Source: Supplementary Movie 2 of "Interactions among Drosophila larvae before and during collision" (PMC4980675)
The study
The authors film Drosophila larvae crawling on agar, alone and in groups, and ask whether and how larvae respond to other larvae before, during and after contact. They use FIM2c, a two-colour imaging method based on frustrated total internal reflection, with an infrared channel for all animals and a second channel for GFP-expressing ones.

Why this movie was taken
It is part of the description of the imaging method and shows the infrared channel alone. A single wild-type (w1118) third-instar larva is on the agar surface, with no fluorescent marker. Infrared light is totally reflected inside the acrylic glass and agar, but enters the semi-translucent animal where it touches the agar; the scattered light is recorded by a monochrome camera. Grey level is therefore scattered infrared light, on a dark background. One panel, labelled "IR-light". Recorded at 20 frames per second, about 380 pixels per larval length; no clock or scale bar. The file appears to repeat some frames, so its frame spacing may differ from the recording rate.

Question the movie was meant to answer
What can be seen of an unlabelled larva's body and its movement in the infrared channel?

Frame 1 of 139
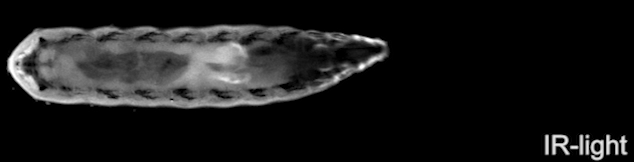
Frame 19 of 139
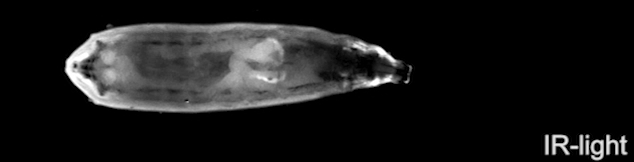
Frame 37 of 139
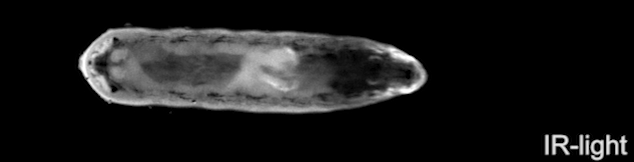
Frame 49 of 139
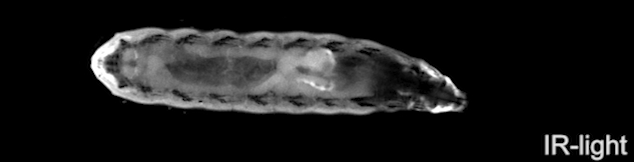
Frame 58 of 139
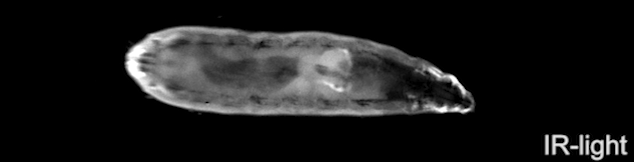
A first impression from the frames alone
A speck at the probable larva-agar interface creeps forward in pulses, matching neither fixed agar nor the flank wall. Reading positions from the sheets, the speck advances roughly 13% of a body length by frame 99 while the tail advances roughly 43%, so the body overtakes it. It is not fixed on the agar. It is not simply glued to the flank either: in frames 1-12 and 40-52 it moves forward while the neighbouring flank gap is nearly still. It moves fastest in the tail-step phases (about 1-24 and 52-70) and almost stops in 28-37 and 75-85. Possible explanations are a particle dragged in a thin liquid film, ventral cuticle sliding before the flank shifts, or slight substrate motion. If it is a film tracer, it reports interfacial slip that the grey level alone cannot show. The notes treat near-still flank gaps as a planted wall, and this speck suggests the ventral contact may behave differently.

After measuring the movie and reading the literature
Crawling maggot carries specks of dirt along
In one film, a speck of dirt lying against a crawling fly maggot creeps forward with each stride at about a third of the animal's pace, probably because moisture around the body drags it, although the moisture itself was not seen.

A fly larva crawls by waves that lift each segment and set it down ahead; between waves the flank is planted. The first reader saw a speck through one flank that followed neither agar nor flank. The cause cannot be tested in these films: there is one speck, one larva, no side view and no imaged liquid.

The motion itself is real. With duplicate frames removed, the speck advances 52 px by frame 99 while the tail advances 162; noise is 0.16 px. In 2 of 3 planted phases it outruns adjacent flank texture (8.7 vs 1.9 px, 8.1 vs 2.6), and in 2 of 2 waves the flank leaps past it. The third planted phase goes against (7.0 vs 10.0), near the tail. It slows in both claimed pauses. Between frames 106 and 114 the tail margin passes over it, so it is outside the animal.

The reader proposed that off-body marks with the same drift would refute the finding. Of two outside particles, the one beside the same flank pulses with the speck (0.82 before any tracker switch; 0.67 after removing tail rhythm), at about 1.85 times the amplitude. The one beside the other flank does not (-0.09) and moves backward in frames 60-72 while the speck moves forward. Whole-image motion cannot give opposite directions or a nearly still flank. But a simple statement that all nearby debris pulses together is wrong.

In movie 3, a rod near the tail shifts about 45 px while the tail moves about 100, then stays within about 1.5 px in frames 220-284, during which the tail moves from 412 to 496. An earlier rod shows no steady forward drift. So related debris motion is seen in 1 of 2 episodes; the speck itself is repeated in none.

The best explanation, at about 0.65, is drag by a water film or meniscus. Larvae are reported to travel surrounded by a water droplet, and undulating walls can pump films carrying tracers. Direct rolling or dragging contact is the main rival. The reader's film-tracer reading is plausible; the suggestion that ventral contact behaves differently from the planted flank is not shown, because the speck lies in the bright marginal strip.

The source paper does not mention it; Figure 2f is a single still, and Figure 5 and Supplementary Figure 6 are schemes. What may be new is only a tracked particle out of step with one larva's flank. Microbeads in and under the film with a side view would decide.

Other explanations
Stage, camera or crop motion: under 0.03. Seen against: the flank moves only 2.6 px in 39-54 while the speck moves 8.1, and two particles go opposite ways in 60-72.
Particle rolled or dragged by direct contact between cuticle and agar: about 0.17. For: advance is 0.32 of the body's. Against: motion during flank stance and shared pulses with a particle outside the outline. Not separable from a film without side view.
Ventral cuticle sliding with the particle on it: about 0.07. Against: the body overtakes it and it leaves at the tail.
Agar surface shear: about 0.05. Against: 52 px gained without recoil.
Internal structure: under 0.02. Confused specks: rejected to frame 111. Remainder: unknown.

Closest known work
Nearest, PMC11265794 (eLife 2024, opened by passages): larvae travel surrounded by a relatively large water droplet whose surface tension pulls upward in a ring. Same: moist layer round a crawling larva. Differs: second instar on elastomer, stress maps, no tracked particles in the passages read. Left as new: a tracked particle moving out of step with the flank.
PMC10676362 (opened by passages): an undulating wall pumps a thin film and its tracers, inspired by snails; same physics class, artificial device.
PMC3549958 (opened by passages): original FIM; agar gives moisture; no debris transport found.
PMC9199175 (opened by passages): larval friction mechanics and floating larvae; no tracers found.
PMC9958210 (opened by passages): slipping of the larva itself.

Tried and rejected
First lower-particle tracker slid onto the body edge (r 0.35); replaced and checked on overlays, then repeated on frames before the particle switch (0.82). First upper-particle comparison gave 0.34 but crossed a near-lost frame (57); restarted at frame 60 it gave -0.09, which I keep. Head motion as step-by-step driver: 0.06; flank motion: 0.36. Tail motion: 0.67-0.71. Automatic debris counts in movie 3 failed. Movie 3 freeze (frames 91-180) not counted. Five searches on films, wet adhesion and particle transport found no paper on debris carried by fly larvae.

